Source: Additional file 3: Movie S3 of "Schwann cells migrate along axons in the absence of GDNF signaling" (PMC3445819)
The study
The authors culture superior cervical ganglia (SCG) from mouse embryos (E15.5 to E18.5) on a three-dimensional rat-tail collagen gel. Nerve growth factor is added so that sympathetic axons grow out into the gel. They use this assay to ask whether GDNF signalling plays a role in the behaviour of Schwann cells along axons, using the Src and Ret kinase inhibitor PP2 and GDNF knockout embryos.

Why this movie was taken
It is the untreated control for a companion movie in which PP2 is added at day in vitro 3 (DIV3), a time when Schwann cells are already present on the axons outside the explant. Imaging started at DIV3. It is a single panel of transmitted light without fluorescent markers, so cells and axons are seen only by their shape and contrast. The stated interval is 10 min per frame; with 96 frames this would be about 16 h. No clock is printed. Scale bar 100 µm.

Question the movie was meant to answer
What do the Schwann cells associated with sympathetic axons do over time in a control explant filmed from DIV3?

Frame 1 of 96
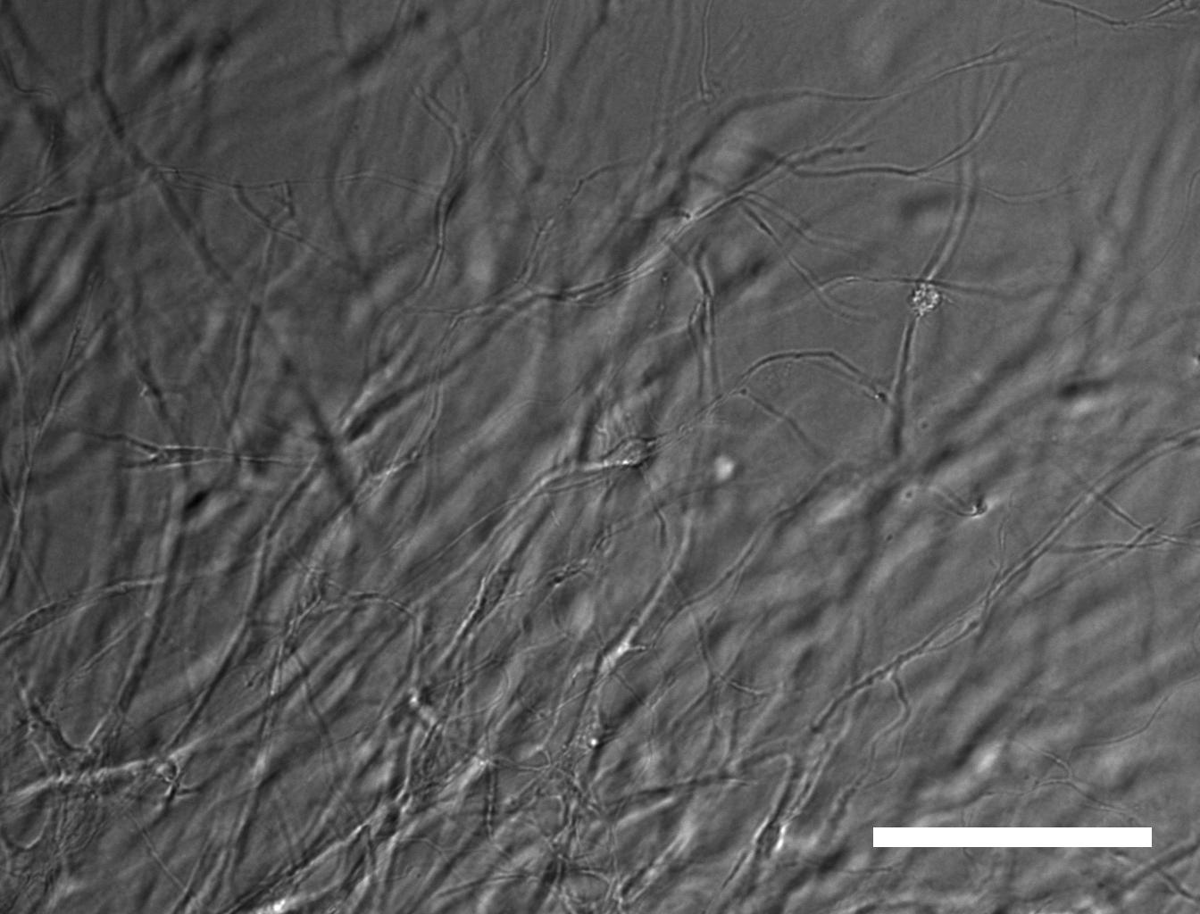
Sympathetic neurons of the embryonic ganglion are sending axons through the collagen, and Schwann cells from the same ganglion use those axons as tracks. Nerve growth factor acts through TrkA on the neurons to sustain their survival and outgrowth. In peripheral nerves generally, Schwann cell precursors depend on axonal signals such as neuregulin, which support their survival, division and migration, so they tend to follow axons rather than lead them. The study asks whether GDNF, signalling through Ret or through other receptors linked to Src-family kinases, also drives this movement; this untreated explant supplies the baseline for PP2.

At DIV3 the axons already form a deep meshwork, with many bundles out of focus at other depths. They are densest on the lower-left side and thin into single fibres and small fascicles toward the upper right, so the ganglion probably lies beyond the lower-left corner. Spindle-shaped thickenings that taper along bundles, including a plump cell body where a central bundle splits into finer fibres, are probably Schwann cells, though shape alone cannot exclude fibroblasts. A rounded, granular body on a more distal bundle could be a dying cell or a cell fragment. A single frame cannot show which cells are migrating, or in which direction.

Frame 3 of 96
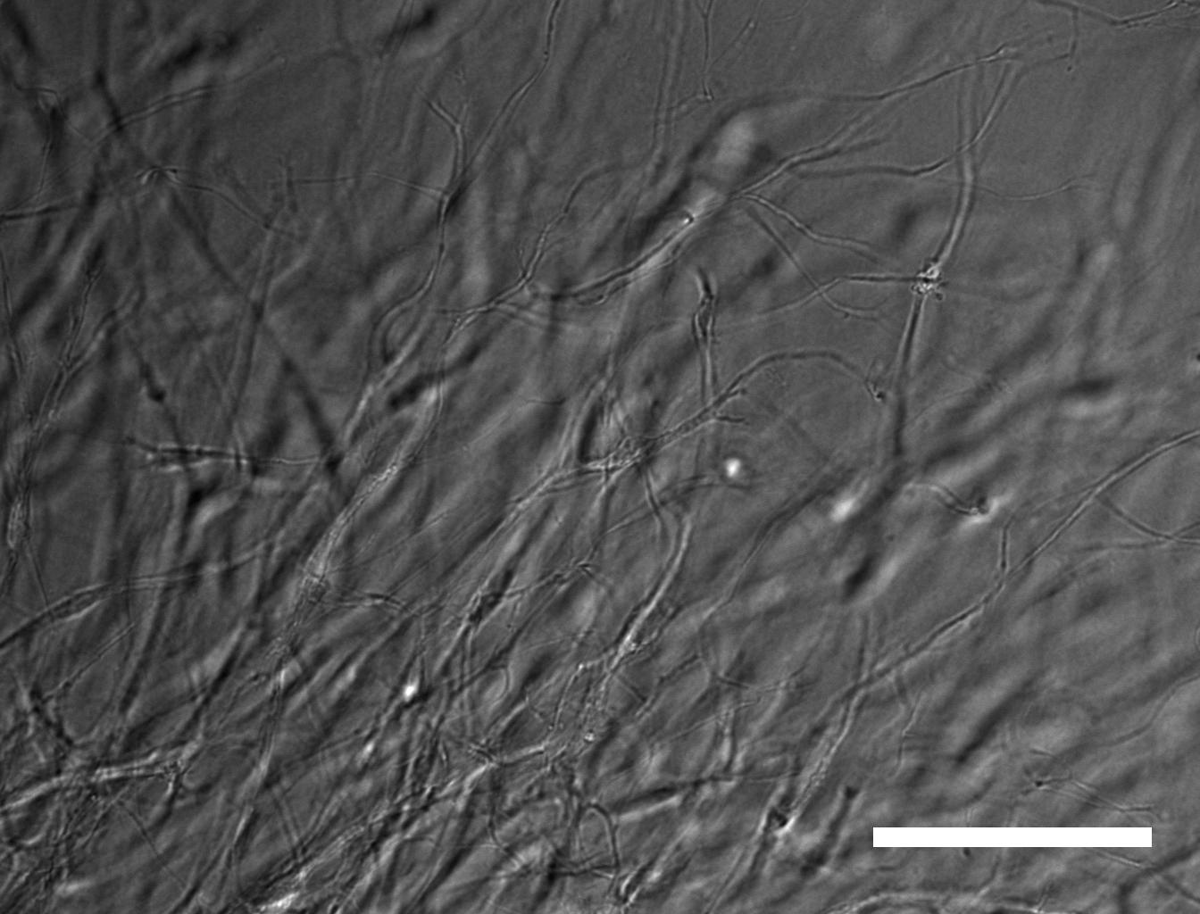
The central cell, probably a Schwann cell, is lengthening along its axons. Its plump body, still compact ten minutes earlier, now tapers into a thicker distal process that follows a fibre already present and ends in a short fork. That fits a migrating Schwann cell extending a leading process by actin assembly and adhesion before its body follows. The body has barely advanced, so this is extension rather than proven migration, and a shift in focus could exaggerate it. A second probable Schwann cell, nearer the ganglion, also lies slimmer along its bundle, having lost most of a stubby side projection.

The granular body on the distal bundle changes from round to irregular and shifts several micrometres while still attached. That activity fits blebbing in a dying cell, though a living, rounded cell remains possible. Fine axon branches also change, but several apparently new fibres, especially farther from these cells, may simply have come into focus.

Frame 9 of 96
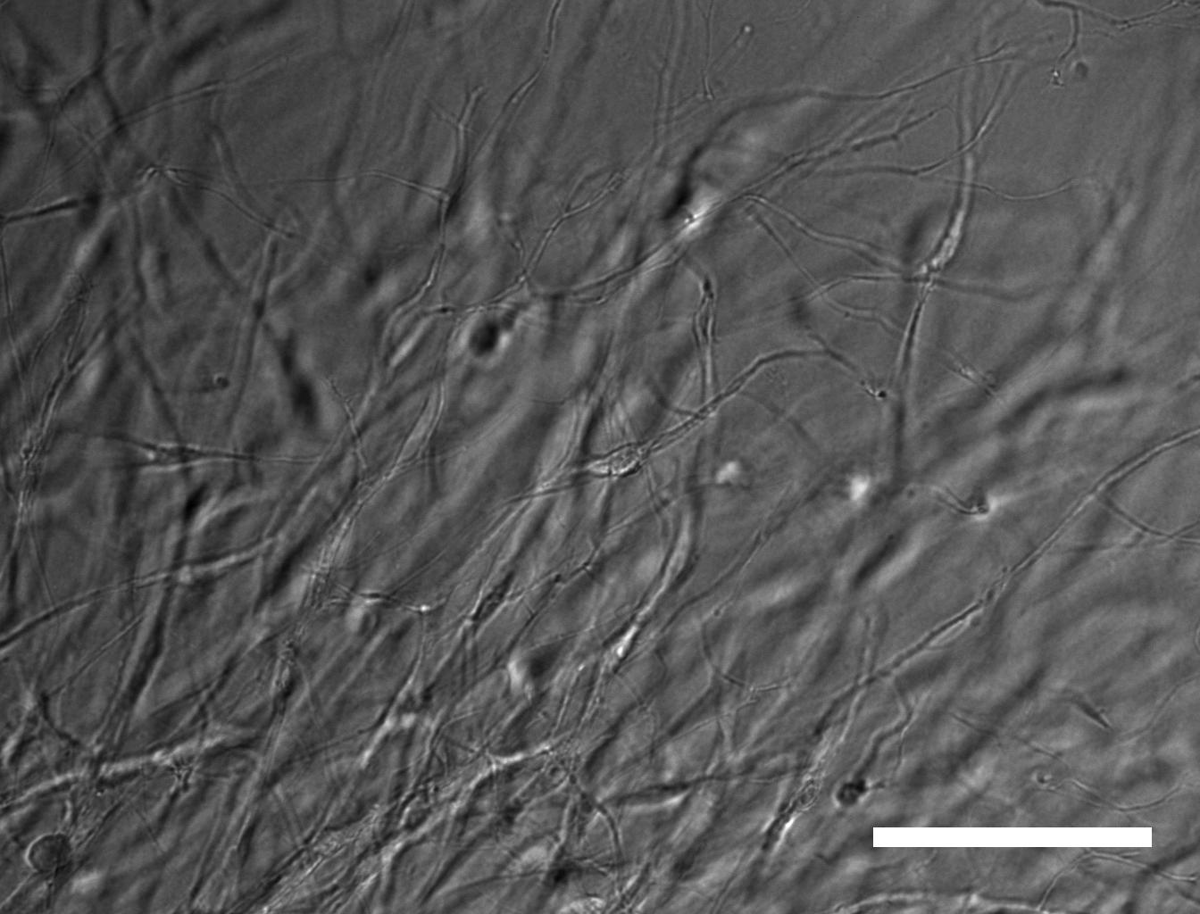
Several axon-associated cells, probably Schwann cells, alternate between compact and spindle forms while their axon tracks largely persist. The granular distal body corrects my reading of a dying cell: still rounded after ten minutes, it then stretches along its bundle and remains a smooth spindle, its body about 15 µm further from the presumed ganglion side. Regained adhesion and polarized actin assembly probably drive this re-spreading, which fits migration along axons at some 15 µm/h, though elongation accounts for part of the shift.

The central cell stays near its branch point; its body swells, slims and becomes oval again, so the earlier lengthening did not lead to net advance. Near the lower bundles, another cell rounds briefly and then re-spreads, while neighbours, including an out-of-focus one further out, become round. Such rounding could be mitotic, since embryonic Schwann cells proliferate on axons, but I see no clear cleavage; detachment, early death or focus changes remain possible.

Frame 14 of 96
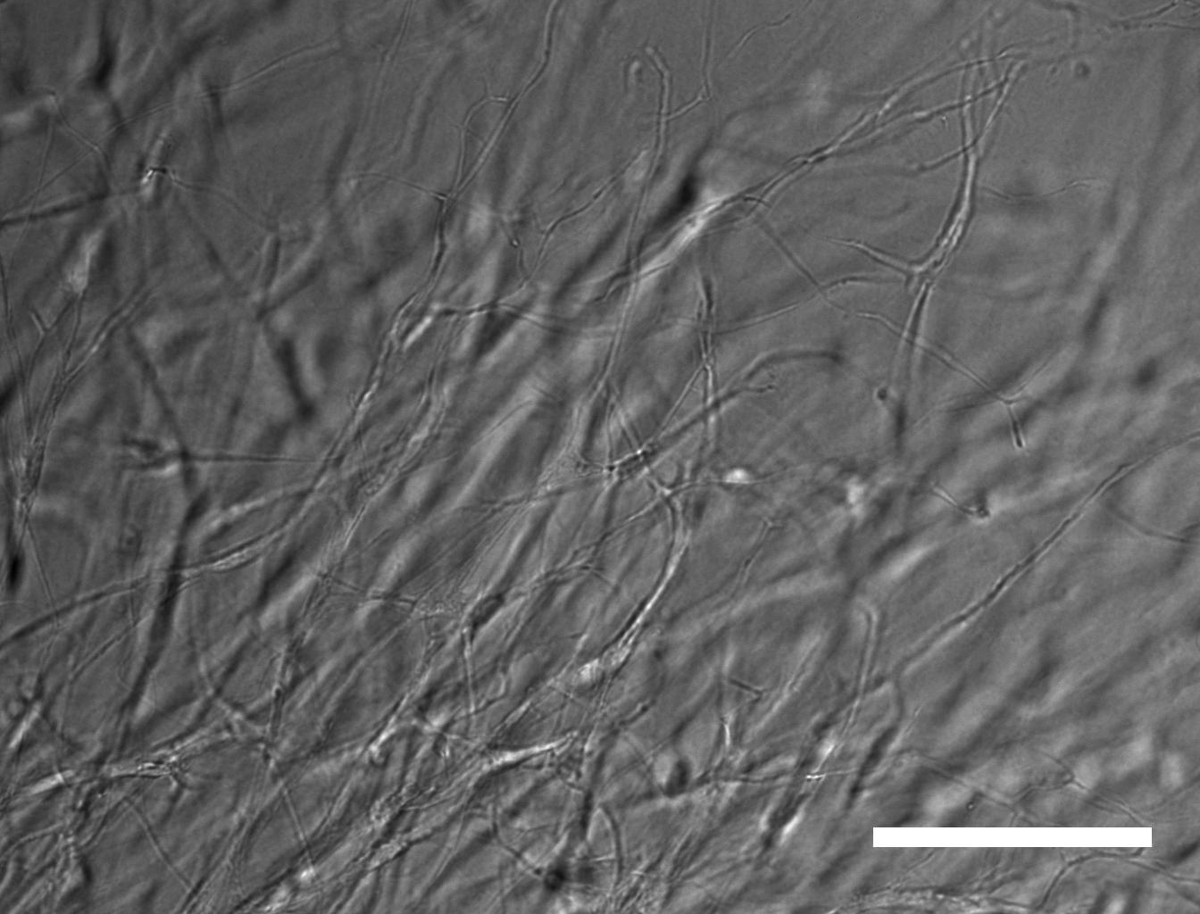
The central cell, probably a Schwann cell, divides without leaving its axons. Its oval body rounds up within ten minutes and by the next frame is two touching spheres, each about 10 µm across. Over the following 30 minutes these flatten into thin, tapered profiles along the fibres at the branch point. Mitotic rounding, an actomyosin ring and then renewed adhesion would explain this order; apoptotic blebbing is less likely, because the bodies re-spread rather than fragment. Chromosomes are not resolved, and the overlapping daughters are hard to separate by the end.

This corrects my last note: the cell's oval shape was probably preparation for mitosis. It also makes division more plausible for the other rounded cells. Several of these, including one on a lower distal bundle, become elongated again, though I cannot count their daughters. The axon scaffold largely persists, so the axon-associated population can probably grow by proliferation as well as by migration from the ganglion.

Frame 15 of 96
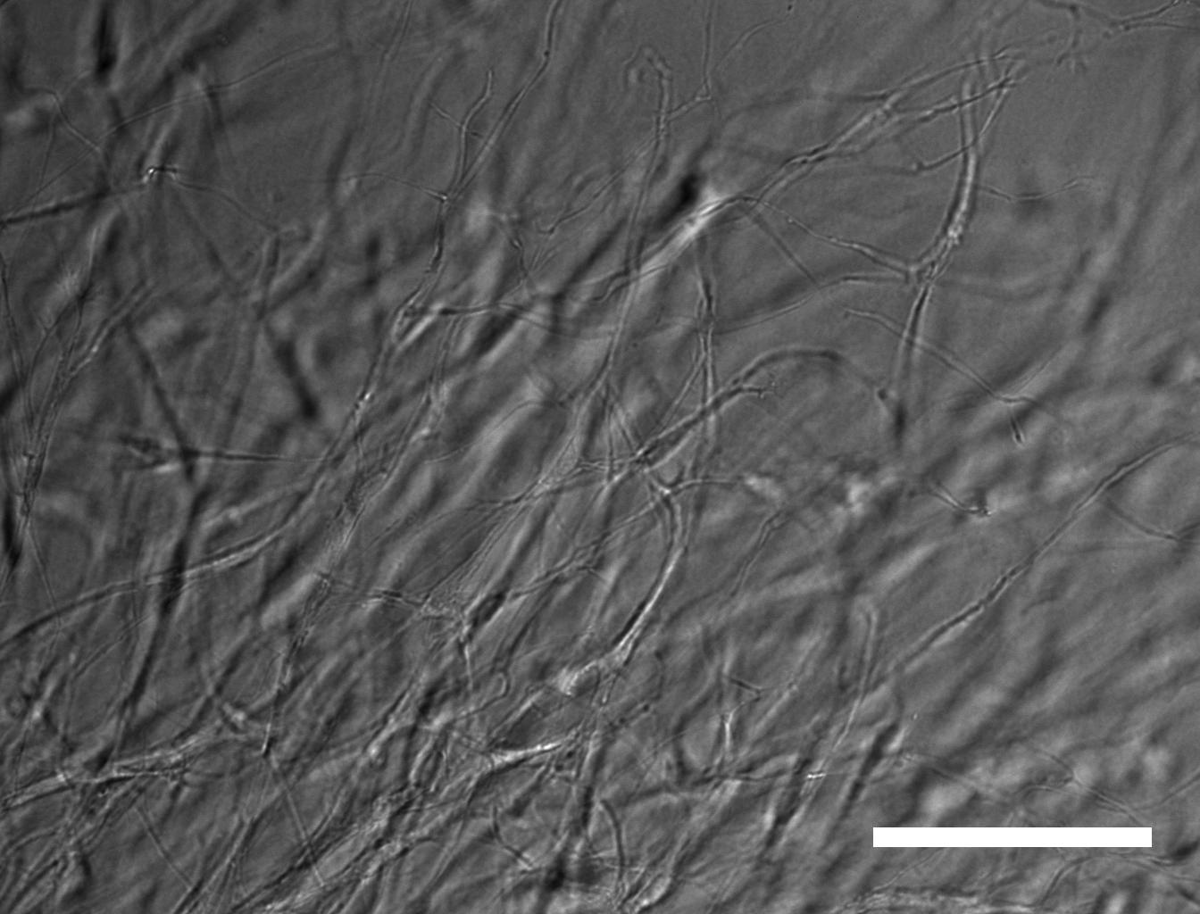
One probable daughter of the central division begins to leave the branch point: its body, compact ten minutes earlier, broadens and lengthens distally along the arched fibre without returning to rounding. That fits renewed adhesion and actin-driven extension, so a fresh daughter can polarize within about 40 minutes of cleavage.

Fine processes also link neighbouring axon bundles beyond the dense meshwork, so the tracks available to Schwann cells are still being remodelled. One free-ended process from the distal branch point now appears continuous with a fibre from the adjacent bundle. Tip extension and adhesion could make such a link, but a jump this large in ten minutes may be a fibre swinging sideways or coming into focus. Shape alone does not tell axons from Schwann cell processes.

The probable Schwann cell along the bundle below the central branch point shifts its proximal end several micrometres toward the presumed ganglion, keeping its long distal process. Movement along axons may therefore be bidirectional, though one interval could be only a shape change. The small refractile body beside the branch point becomes flatter and irregular, fitting re-spreading without excluding a dying cell.

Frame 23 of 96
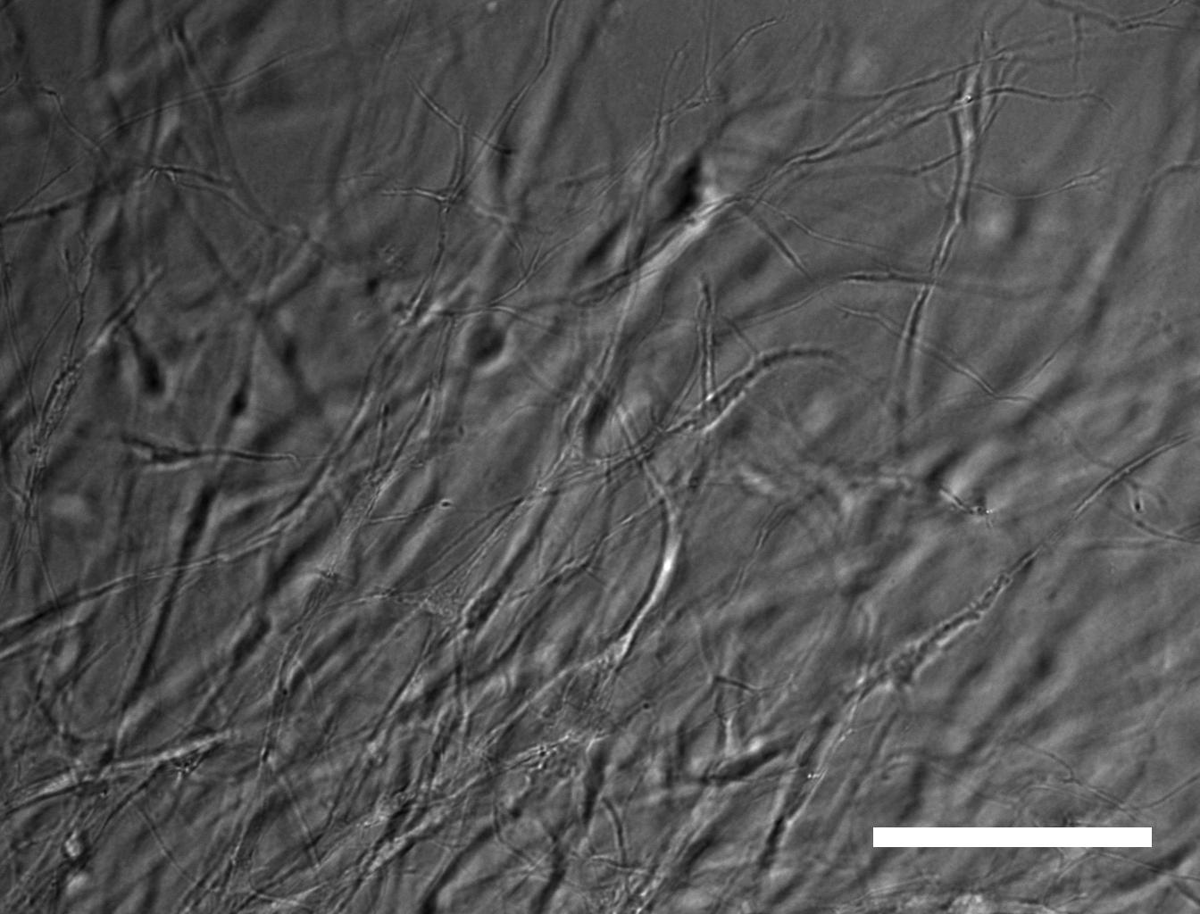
The axon-associated population is moving and dividing, and may be losing a cell. A probable daughter of the central division leaves the branch point along the arched fibre, travels some 30 µm outward in 20–30 minutes, slips back by several micrometres, then advances again, so a newly divided cell can migrate at once. On the far distal bundle, the probable Schwann cell glides about 35 µm outward in 80 minutes, near 25 µm/h, as its bundle stays in place. The cell below the central branch point loses its proximal bulb and shifts its thick body some 20 µm outward, so the inward shift in my last note was only a temporary shape change. On the right-hand bundle, a granular spindle thickens toward the ganglion side, from inward movement, spreading or a second cell arriving.

Three rounded, out-of-focus cells each become two bodies within about ten minutes: one on the lower distal bundle, one among the lower bundles and one close to the presumed ganglion. The first two pairs then move apart, which fits division. By contrast, a nearby spindle shortens, breaks into a cluster of refractile granules within ten minutes, and leaves faint, irregular remnants half an hour later. That order fits apoptosis, but blebbing before re-spreading remains possible.

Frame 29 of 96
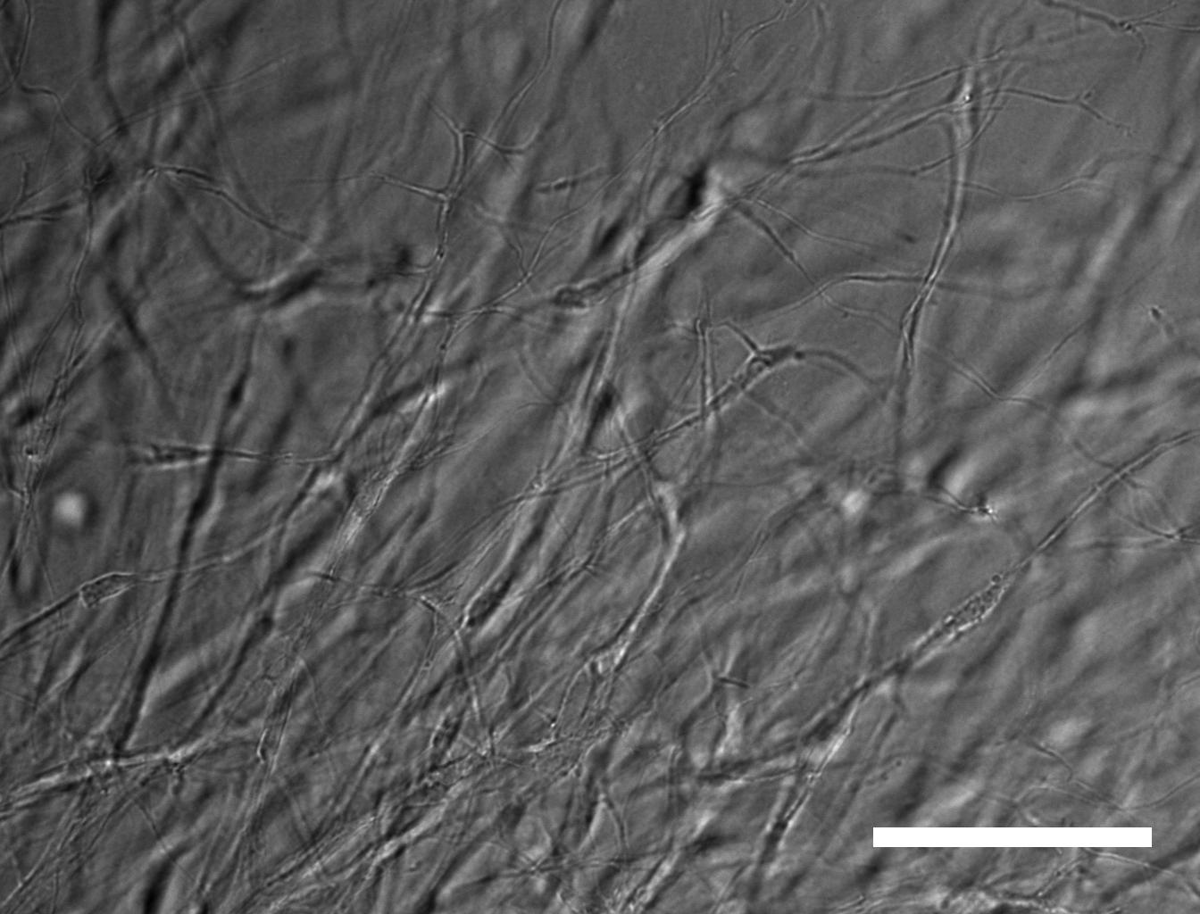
Probable Schwann cells keep spreading outward along an axon scaffold that mostly holds its layout. A cell enters on the bundle nearest the presumed ganglion side and travels roughly 25 µm distally within about 40 minutes, ending as a compact oval with its bundle in front and behind. On the right-hand bundle, the granular spindle draws in its thick ganglion-side part and gathers its body about 20 µm further out, so the thickening I noted there was not sustained inward movement. This fits front adhesion followed by actomyosin contraction at the rear.

Division also continues. Two cells by the lower bundles become bright spheres, and each resolves into two adjoining bodies within ten minutes, with centers about 6–11 µm apart. All lose that form over the next 10–30 minutes without obvious debris, as expected of sisters regaining adhesion, although both pairs are out of focus. The touching spheres near the ganglion also disappear without debris. A rounded, out-of-focus cell left of center elongates, and a spindle then lies about 35 µm further out. It is probably the same cell or its daughter, but focus changes make the link uncertain.

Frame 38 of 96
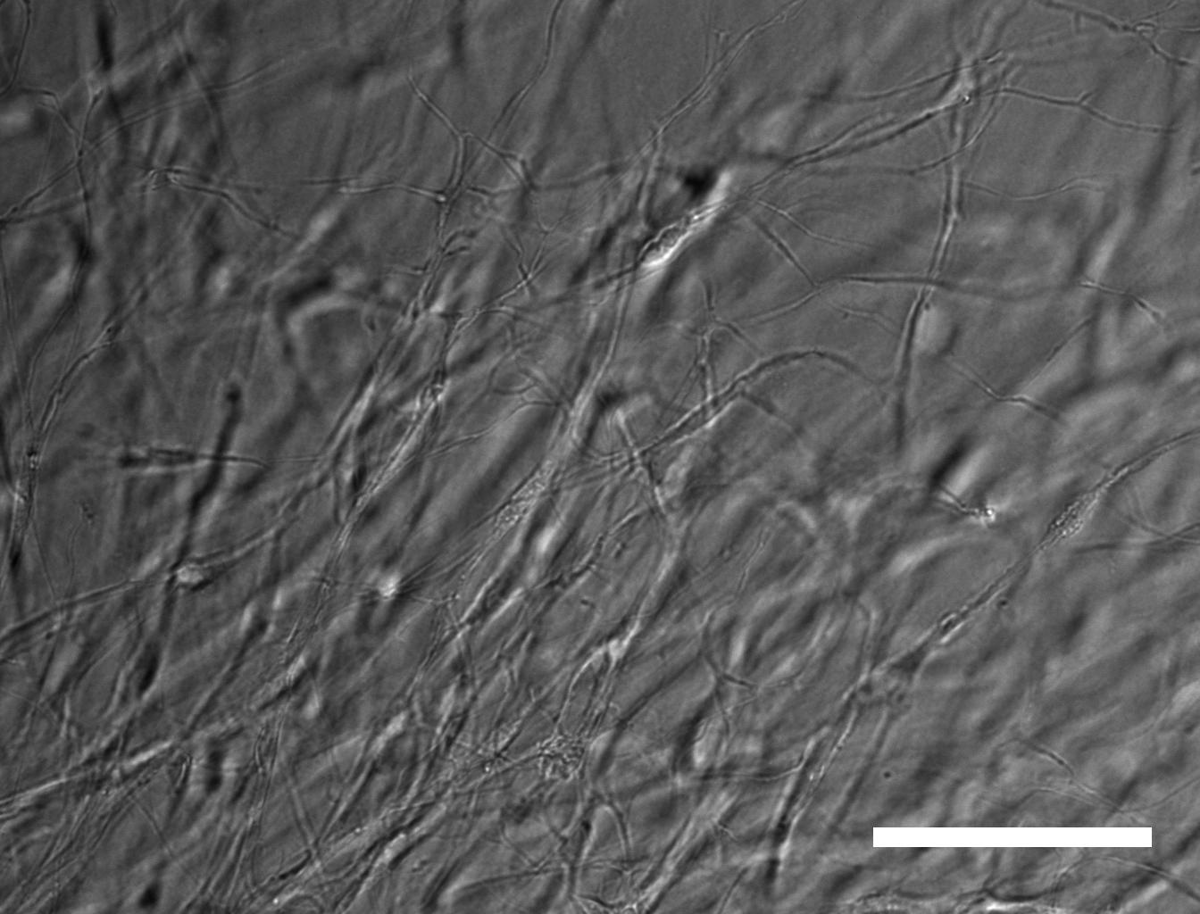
Probable Schwann cells on several tracks now advance outward together, in bursts rather than steadily. The right-hand granular spindle lingers for about half an hour, then covers some 40 µm in the next hour. Near the center, a broad granular cell leaves a bundle junction and glides close to 40 µm in an hour. The oval cell beneath the thick central bundle compacts to a sphere, then re-spreads as a bright spindle some 40 µm further out. The cell that entered nearest the ganglion gains roughly 30 µm. Cycles of front adhesion and rear contraction probably produce these pauses and surges.

Division accompanies the surge. At the proximal left edge, an out-of-focus sphere becomes two separate bodies about 12 µm apart within the first ten minutes, and both fade by the next frame, fitting cleavage and re-spreading.

The probable daughter on the arched fibre thins and appears to slip inward, so direction may not be fixed, although flattening could look similar. Among the lower bundles, a flat granular cell becomes a cluster of small vesicle-like beads, fitting blebbing and perhaps early apoptosis. A cell broke into granules at the same place hours earlier, so repeated blebbing with re-spreading is possible too.

